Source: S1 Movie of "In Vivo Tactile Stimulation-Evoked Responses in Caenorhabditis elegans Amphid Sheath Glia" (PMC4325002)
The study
The authors touch the nose tip of living, glued day 2 adult worms with a glass probe (about 5 µm tip, moved by a piezoelectric actuator) and measure electrical currents and calcium in the AMsh glial cell and in a neighbouring touch-receptor neuron, ASH.

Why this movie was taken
It is the basic calcium imaging test of the AMsh cell, with no drug. The worm carries GCaMP5.0, a calcium sensor that is brighter when calcium rises, under the vap-1 promoter, which is specific to AMsh cells. mCherry was co-expressed as a calcium-insensitive reference for the measurements; the movie is a single grey-scale view, taken to be GCaMP5.0. Each AMsh cell has a cell body and a long process reaching the nose tip; amphid organs lie on both sides of the head. The frames label only "AMsh glial cell" and "20 µm nose touch". 60x objective, EMCCD camera. Stimulus: 20 µm displacement, 2 Hz, for 5 s. Its start in the movie, the frame interval and the scale are not given.

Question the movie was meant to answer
Does calcium in the AMsh cell change with touch to the nose tip, and if so where and when?

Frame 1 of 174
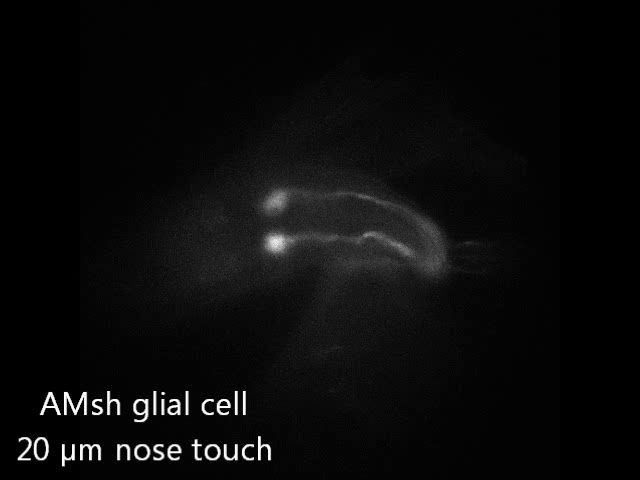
The two amphid sheath glia, one from each side of the head, appear to be at rest, each holding the low baseline calcium against which touch will be judged. The vap-1 promoter limits GCaMP5.0 to these cells, so the two rounded cell bodies and the long processes running forward from them, converging at the nose tip of the bent, glued head, are the glia themselves. From other work, each process ends in a sheath around the sensory endings of the amphid neurons, including the touch receptor ASH, and the glia regulate the ionic and secreted surroundings of those endings. That places glial membrane right where the nose is pressed.

The experiment asks whether the glia themselves respond to touch, and whether calcium rises first at the nose ending, along the process or in the cell body. Faint lines just ahead of the nose are probably the glass probe, and nothing yet shows that it has pressed. One cell body is brighter than the other, but a single frame cannot make that a calcium difference: sensor level, cell thickness and focus also set brightness, and parts of the processes are blurred. Any response must appear as a change within the same cell.

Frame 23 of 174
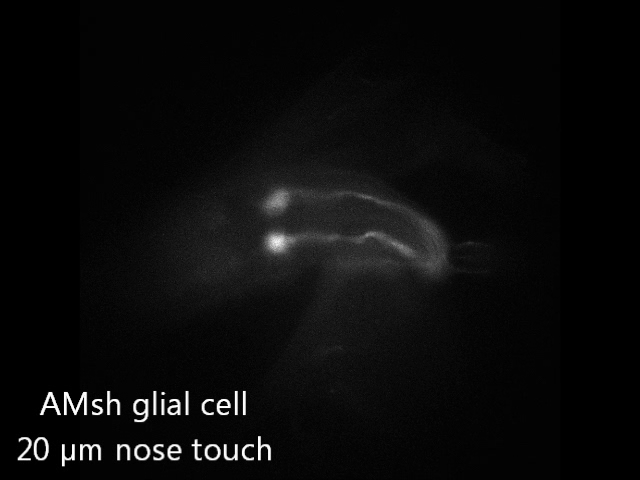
Both AMsh glia stay at rest: neither cell body, neither process nor the shared ending at the nose brightens beyond frame-to-frame flicker, so GCaMP5.0 reports no clear calcium rise anywhere in the cells. The nose and processes hold almost the same position, with only slight shifts in sharpness near the tip, and no repeated indentation shows that the probe has begun its touches.

The steadiness is useful in itself. Neither glial cell shows a spontaneous calcium transient here, and being glued and illuminated has not set off a visible one over this stretch. Resting calcium is probably held low by the usual balance of small leaks against pumps that export calcium or return it to internal stores. The brightness difference between the two cell bodies also persists, as expected if it comes from sensor level, thickness or focus, though a stable difference in resting calcium is not excluded.

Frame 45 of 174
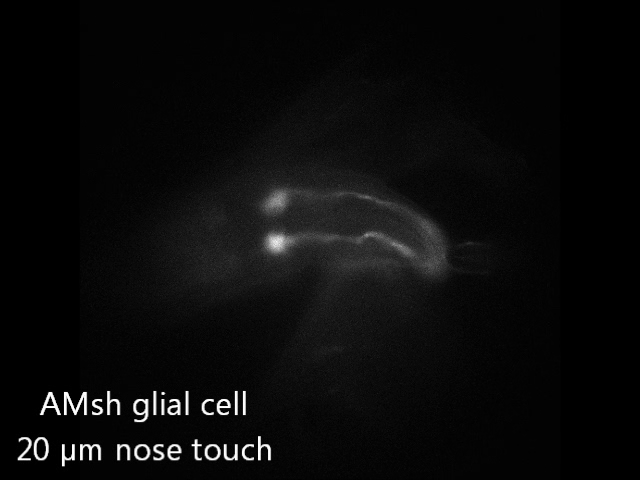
Both AMsh glia are still at their resting calcium level. GCaMP5.0 stays within a few percent of its starting value in each cell body, along both processes and at the nose endings, so neither cell has produced a visible transient or a wave travelling between ending and cell body. The dimmer and brighter cell bodies keep their relative levels, which again fits a fixed difference between the cells rather than one of them slowly responding.

The probe just ahead of the nose and the bend in the nearer process have not moved, so the touches have not begun. The flat calcium signal therefore cannot be read as a failure to respond to touch. It extends the baseline, and shows no upward drift or bleaching that would confuse a later rise.

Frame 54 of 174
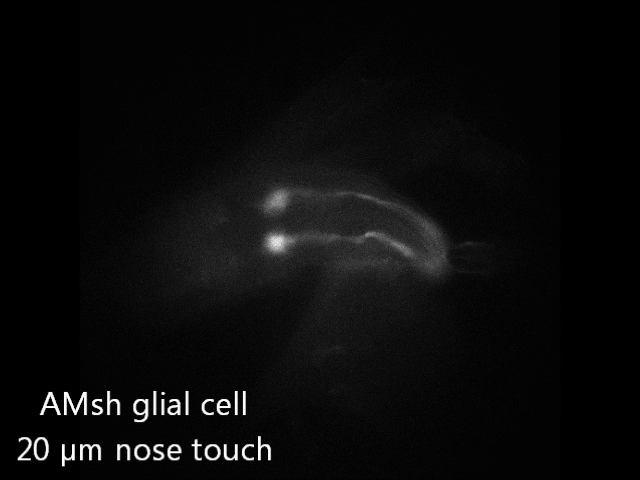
Both AMsh glia remain at resting calcium. GCaMP5.0 in the two cell bodies, along the processes and at the nose endings changes no more than it flickers during the rest of the baseline, and no rise starts at one end of a cell and spreads toward the other.

The nose, the probe and the bend in the nearer process also keep their places. A 20 µm displacement repeated at 2 Hz should rock the tip and its glial endings visibly if the pictures catch it, so the probe has probably not begun to press. The flat signal still belongs to the baseline, and says nothing yet about whether the glia sense touch.

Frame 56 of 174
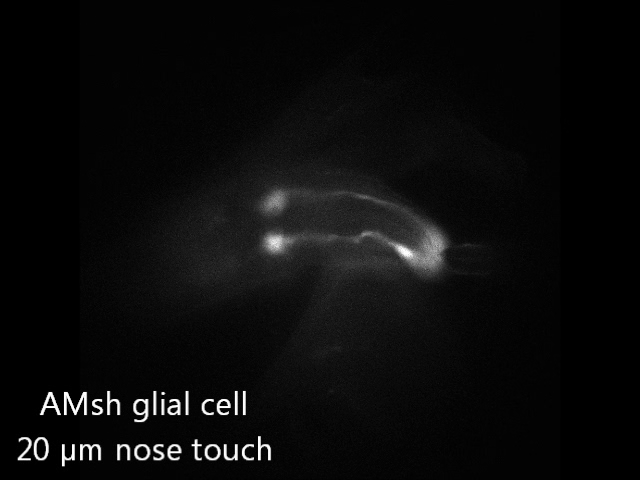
The AMsh glia are now being touched, and GCaMP5.0 brightens at their nose ends, where the force arrives. The nose tip is slightly notched against the probe and both cell bodies have shifted a very little backward, so the push is transmitted along the head. In the next recorded picture after rest, the front of both processes is clearly brighter, most strongly a short segment of one process just behind the tip, which reaches about two and a half times its resting level. Neither cell body nor rear process has brightened, so the response so far is confined to the front.

The nose and probe are displaced only slightly here, and the total light from the front of the head has risen, not just its concentration in one spot. Bunching or refocusing is therefore unlikely to explain most of the brightening, and a calcium rise at the endings is the better reading. Calcium probably enters there, through mechanically gated channels or the depolarization they cause; in other work on AMsh glia, the voltage-gated channel EGL-19 carries much of the touch response (PMC9247319). Signals from touched neurons such as ASH could also contribute.

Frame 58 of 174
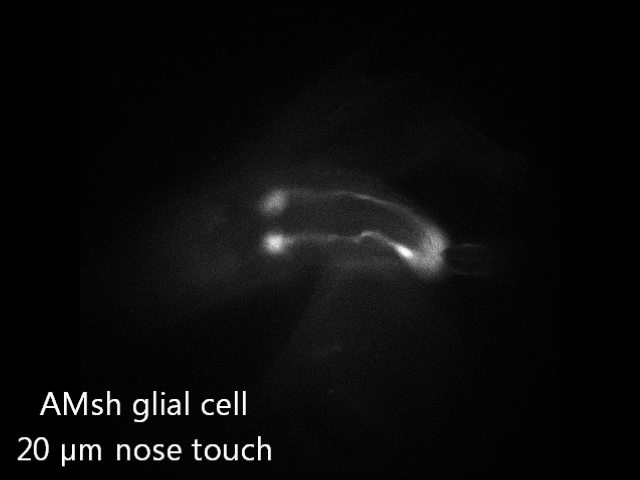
The AMsh glia cannot be seen to do anything new here, because the file is still showing the same recorded picture as at frame 56. The unchanged nose, bright front ends and resting cell bodies therefore do not show that the probe is holding still, or that calcium has reached a balance between entry and removal.

The pictures of the living animal come only once every four or five frames. A 2 Hz stroke, or the climb of GCaMP5.0 itself, could pass between two of them unseen, so the sudden appearance of the front signal is no evidence against calcium.

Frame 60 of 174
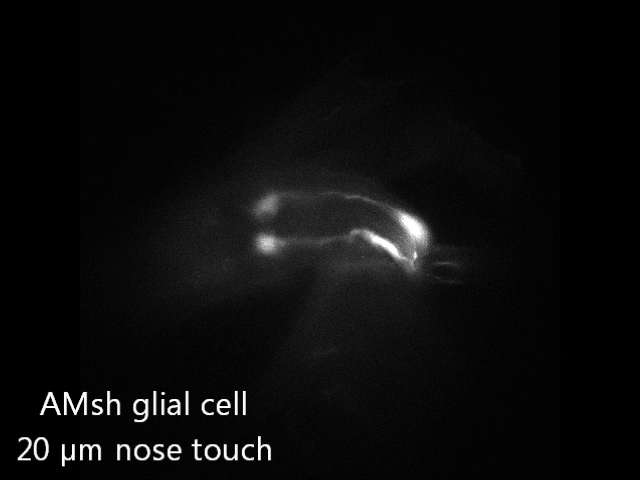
The probe now drives the nose far back, and both AMsh glia brighten strongly in their front processes. The nose tip and both cell bodies move backward together, several times farther than at first contact. In one glial cell, the bright segment behind the tip now reaches back to the bend in its process; in the other, a broad front stretch that was barely above rest becomes intense. GCaMP5.0 does not rise in either cell body or in the rear processes.

Calcium is probably entering the front of each cell and spreading a short way back, helped by voltage-gated channels or release from internal stores. The two cells respond together, as expected if each feels the same push, though signals from touched neurons remain possible. Squeezing of the endings must add to the very bright patch in the second cell. It does not easily explain the first cell's brightening as far as the bend, where the process is little folded, or the further increase in total light from the front of the head.

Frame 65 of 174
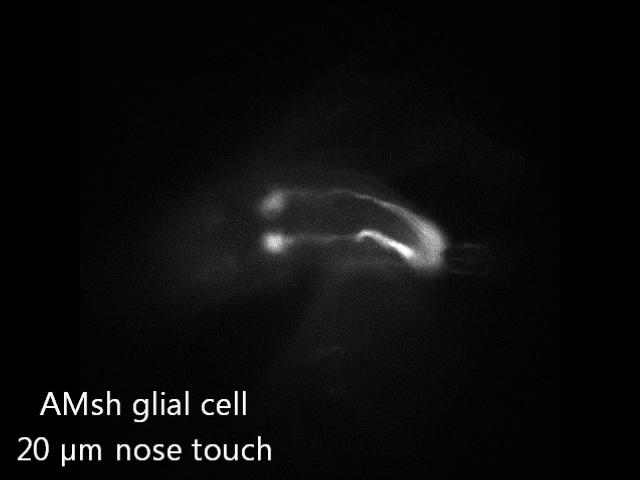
The probe eases off, and both AMsh glia keep bright front processes as the nose recovers, which is strong evidence for a real calcium rise. The nose and both cell bodies move forward and the folded endings open out, back to almost the same posture as at first contact, with a slight notch remaining at the tip.

In one cell, GCaMP5.0 stays bright from the bend almost to the nose, although this process is no longer compressed. In the other, the intense patch spreads into a broader, dimmer band, but the band is still about twice as bright as at first contact with the nose in the same posture. The total light from the front of the head hardly falls on release. Compression therefore concentrated the second cell's signal without creating most of it, and its dimming is unfolding rather than calcium clearance.

Calcium that has entered outlasts the push in this way because pumps and buffers need time to clear it and GCaMP itself dims slowly. Neither cell body brightens, so the response is still confined to the front processes.

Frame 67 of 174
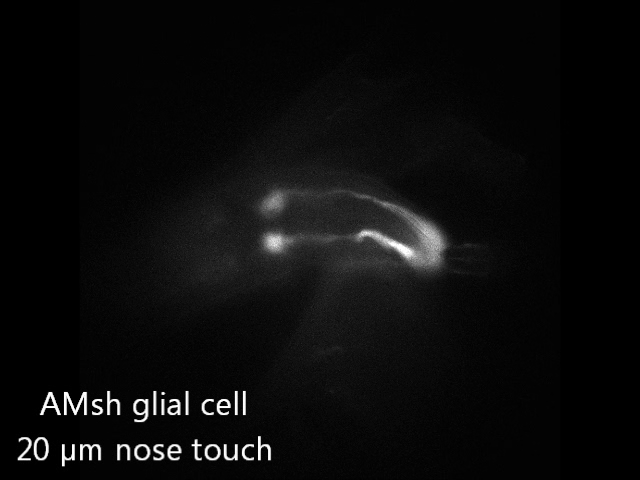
The AMsh glia show nothing new at this point, since the file is still repeating the picture recorded at frame 65, just after the probe eased off. The bright front process in one cell, the broader band in the other and the resting cell bodies are the same observation, not a second one.

The lack of dimming therefore says nothing about how fast calcium is being cleared, and the still nose does not show that the probe has paused. What stands is the earlier finding: calcium in both front processes remains raised with the push relaxed, and has not reached either cell body.

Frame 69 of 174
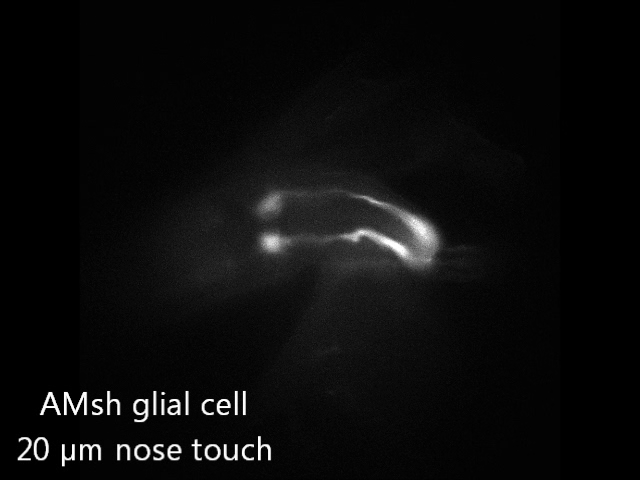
The probe presses again, less deeply, and in both AMsh glia the calcium signal now extends farther back from the nose. The nose and both cell bodies are pushed back together and the front processes shorten and bend. This is probably another of the ten strokes of the 2 Hz train; strokes may have passed unseen between pictures.

In one cell, GCaMP5.0 has moved past the bend and lit a short stretch of the rear process. The earlier, deeper push folded this process more without lighting that stretch so strongly, so spreading calcium is a better explanation than folding or focus. In the other cell, the thin part of the process behind its front band also brightens, while the band itself intensifies as it is squeezed. The band's rise and fall with the probe is partly mechanical, but its backward extension is not easily so.

Neither cell body brightens, so the signal has left the touched end but has not arrived.

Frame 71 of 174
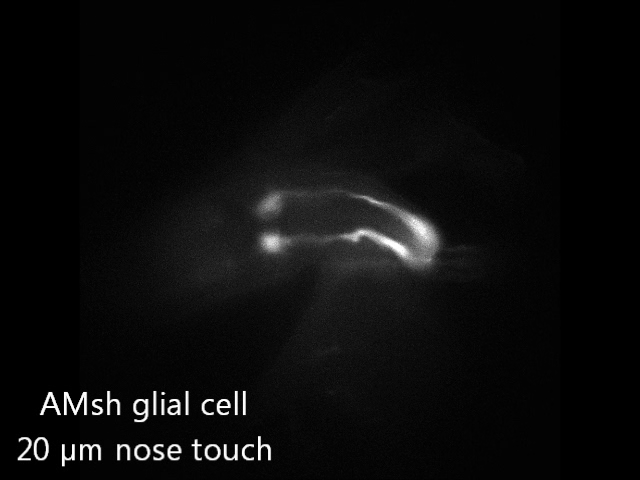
The AMsh glia again give no new information here, because the file repeats the picture recorded at frame 69. The pushed-back nose, the squeezed band in one cell and the signal just past the bend in the other are unchanged because no later moment has yet been shown.

The flat level therefore cannot be taken as calcium entry balanced by removal, or as a sign that the signal behind the bend has stopped. Whether it continues toward the cell body can only be judged from the next recorded picture.

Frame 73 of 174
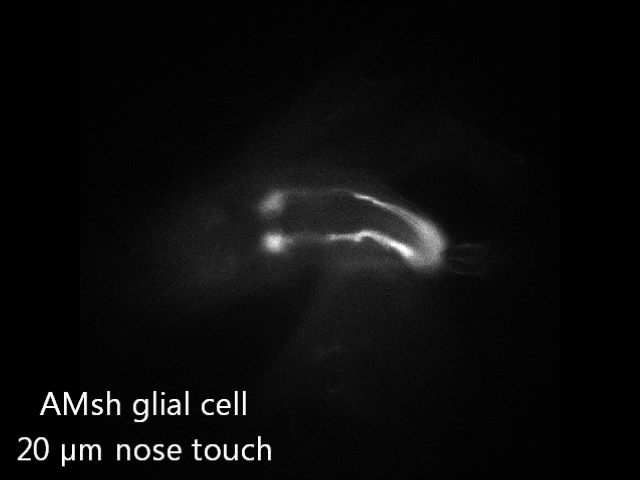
The AMsh glia are relieved of part of the push, and in both cells the GCaMP5.0 signal reaches farther back, as expected of calcium spreading from the touched end. In one cell the bright stretch behind the bend roughly doubles in length toward its cell body, even though compression is easing and the head has moved forward.

In the other cell, the squeezed band dims and widens as it opens out, repeating the first release. Its thin stretch farther back brightens by about half at the same time, so this cell too is carrying the signal backward, and the dimming of the band is unfolding rather than a loss of calcium.

Calcium may be diffusing back along each process, perhaps aided by local entry or store release. Neither cell body brightens.

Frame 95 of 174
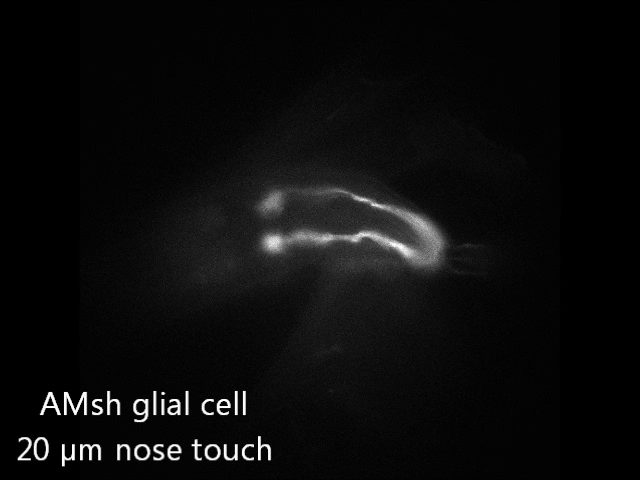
The AMsh glia now carry a calcium signal back from the touched end toward their cell bodies. In one cell, GCaMP5.0 brightens progressively from behind the bend along the rear process and almost reaches the cell body; in the other, the signal covers a similar length but remains behind. After one slight further displacement at frame 77, the nose and both cell bodies stay nearly still, so compression cannot explain this advance. Each newly reached stretch of process rises to roughly twice its resting level or more and then holds it.

The front slows as it goes: in the first cell, the later of two equal lengths of rear process takes about one and a half times as long to light up. Slowing is expected if diffusion from the front does much of the work, or if the process widens toward the body. The steep front and sustained plateau still leave room for local entry or release from internal stores along the way.

The first cell's process dims by about a tenth near the nose as the rear brightens, so calcium may be starting to clear where it rose first. Neither cell body has brightened.

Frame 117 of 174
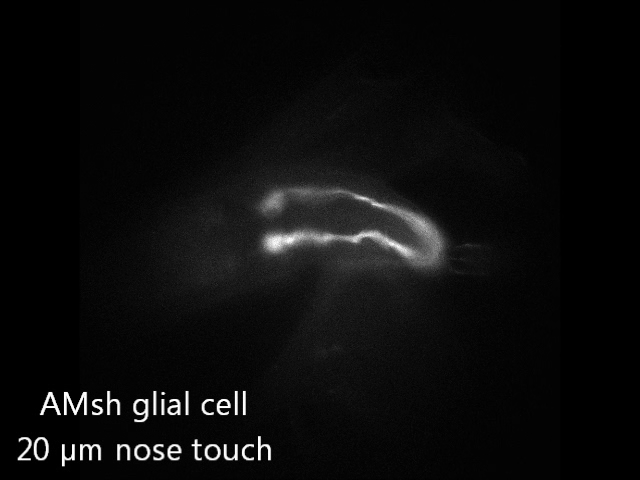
The calcium signal now reaches the cell body of one AMsh glial cell, while the end that was touched begins to recover. GCaMP5.0 fills the last dim gap between that cell's rear process and its body, and the body's process-facing side brightens by the end of the interval. Over the same stretch its front process gradually dims near the nose. With the nose and cell bodies almost still, this is best read as calcium being cleared where it rose first while it rises farther back.

In the other glial cell, the rear process also brightens slowly toward the body, but remains dimmer, and its body shows no clear rise. The two cells thus share the direction of spread but differ in timing or strength, perhaps through unequal force or sensor level.

Pumps are probably removing calcium at the front while diffusion, store release or local entry carries the signal backward. The rise continues without visible new pushes, so it outlasts the strokes seen here.

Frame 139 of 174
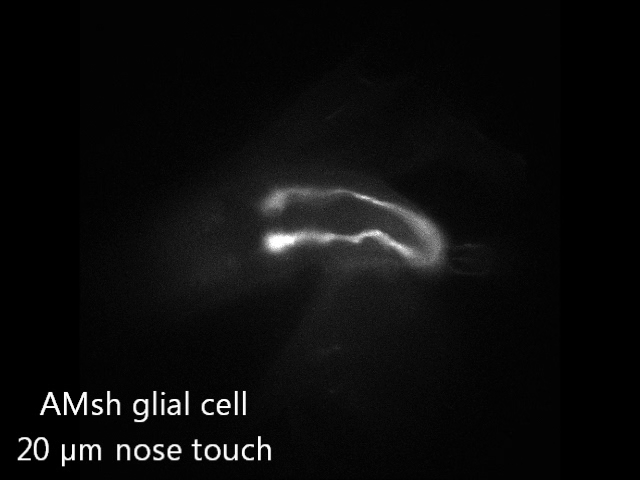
Calcium now rises strongly through the cell body of the first AMsh glial cell, completing the spread from touched end to soma. GCaMP5.0 brightens steadily there, beginning on the process-facing side and filling most of the body. The process feeding it has reached a plateau of over twice its resting level and holds it, while the front near the nose dims by about a tenth. The nose and cell bodies stay nearly still, so compression is not the cause.

The body outshines every other part of the cell, but it was already the brightest part at rest and much of it is now at the display limit. Relative to rest, the process has risen at least as much as the part of the soma that can still be read. Calcium delivered from the process could therefore account for this rise, and added calcium from internal stores or local channels is possible but not shown. A large soma volume fed through a thin process would be expected to fill slowly.

In the other cell, the front band fades slowly and the junction between rear process and body brightens. Its body rises slightly at that edge, so its response lags.

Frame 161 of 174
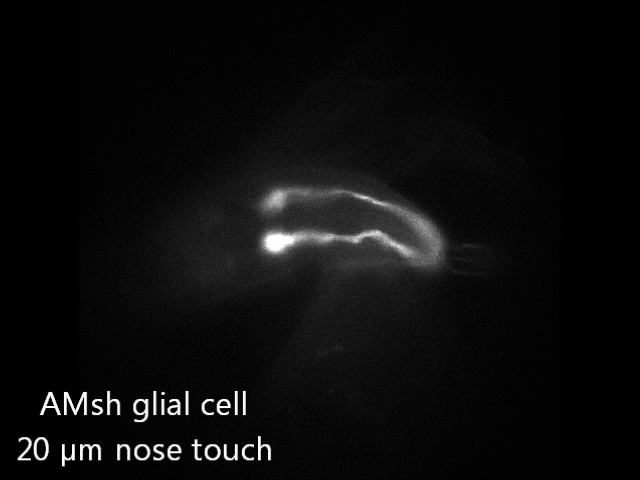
Calcium is now rising in the cell bodies of both AMsh glia, so the second cell completes the same front-to-rear sequence as the first, only later. GCaMP5.0 brightens gradually in the second soma, to about a third above rest, first on its process-facing side. The second process also reaches a lower level above rest than the first, though tissue haze makes the exact difference unsafe.

In the first cell, the soma becomes brighter and more evenly filled, but most of it reaches the display limit, so a plateau there could not be told from a continuing rise. The rear processes of both cells hold their plateau within a few percent, while both front processes dim slightly. With the head still, this fits calcium clearing at the touched end while the somata are still gaining it.

A soma can keep climbing beside a steady, raised process simply because calcium still flows into a large volume; its own supply from internal stores or local channels remains possible. The shared delay suggests that touch starts a cell-wide response in each glial cell, though neurons could still help trigger it.

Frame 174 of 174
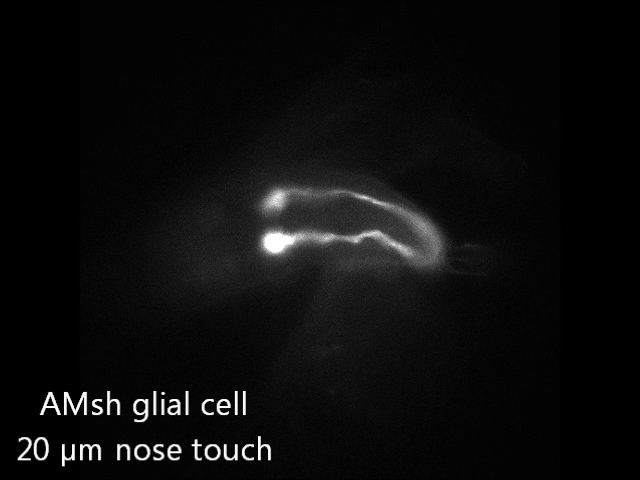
Both AMsh glia end the movie with calcium still rising in their cell bodies while their processes stay raised. GCaMP5.0 climbs fastest yet in the second soma, to more than one and a half times rest, and it is now lit across most of its width rather than mainly at its process-facing side. The area of the first soma at the display limit grows by about a third, so it too is still gaining, although its true level cannot be read. The rear processes hold their plateau; only the front processes fade a little, with the head still.

The second soma's rise quickens while the process feeding it stays level. That could mean local release or entry at the soma, or simply the steep response of GCaMP to calcium that keeps arriving. No soma has begun to recover, so the decay is not captured.

For the question asked, calcium does change with touch: it rises first near the nose, then travels back to the soma well after the visible pushes, in both glia. Compression sharpened the early brightness, but calcium made most of it, since it persisted when the nose relaxed. This movie alone cannot show whether the glia sense force themselves or respond to neurons such as ASH.

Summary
The two amphid sheath glia send long processes to the nose tip, where, from other work, they form the base of the channel around sensory endings including that of ASH (PMC12675366). The file shows each recorded picture for four or five frames, about 41 pictures in all, so it undersamples the 2 Hz strokes. GCaMP5.0 stayed at baseline in both cells through frame 55. At frame 56, with the nose only slightly displaced, both front processes brightened. A deep push appears at frame 60, a release at 65, a shallower push at 69, and a slight one at 77. Squeezing concentrated the front signal in one cell, but the total light from the front hardly fell on release, so most of the rise was calcium.

By frame 69 the signal had passed back from the front in both cells. It almost reached the first soma by frame 95, entered it by 117 and filled it strongly by 139. The second soma rose clearly only by frame 161. The front processes dimmed slightly, while the rear processes held a plateau of about two to two and a half times rest. At frame 174 both somata were still rising. Calcium probably enters near the touched end and spreads by diffusion, with or without store release or local channels; in other work AMsh EGL-19 carries much of the response (PMC9247319), and PEZO-1 is not required (PMC12231307).

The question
Yes: calcium in both AMsh cells rises after nose touch, first in the front process, then along the rear process, and last in the soma. The movie answers whether and where fairly clearly, but when only in order, because the picture interval is not given. The same laboratory later sampled at 1 Hz with this stimulus (PMC9247319), and the touch-related pictures at frames 56–77 would fit that, but it is a guess. Frames 1–55 show the flat baseline, 56–68 the front response, 69–117 the backward spread, and 117–174 the rise in the somata. Frames within one repeated picture carry no extra timing. No mCherry channel is shown, the first soma saturates, and neither peak nor recovery of the somata is established.

This single untreated trial cannot show whether the glia sense force themselves. The study's companion movies help: with amiloride, an AMsh soma still rose by about 60%, while ASH cell bodies showed no clear lasting rise. Amiloride-sensitive ASH activity is therefore probably not needed, though each is one trial.

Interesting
First, the second soma's rise quickened at the end while its process stayed level. This could mean calcium release or entry at the soma, or only the steep response of GCaMP. In the companion 10 µm movie the soma later fell back below its starting level while its process stayed raised, which suggests that the soma handles calcium separately, if focus did not change. Confidence is low to moderate. Unsaturated GCaMP/mCherry ratios, with ryanodine or IP3 receptor mutants or AMsh knock-down of EGL-19, would test it.

Second, the backward spread slowed toward the soma, about threefold in the first cell and less in the second. Diffusion and a widening process would both do this, whereas a fully self-renewing wave in a uniform process would keep its speed. The slowing is fairly certain, its cause is not. Faster volumetric imaging, with store release blocked, would separate them.

Third, the two glia responded in the same order, but the second ran two to four pictures behind along the rear process and its process rose less. Unequal force, sensor level, haze or true left-right difference could explain this. The lag is fairly certain, its cause is not. Shifting the probe across the nose, and comparing ratios across many worms, would separate these.

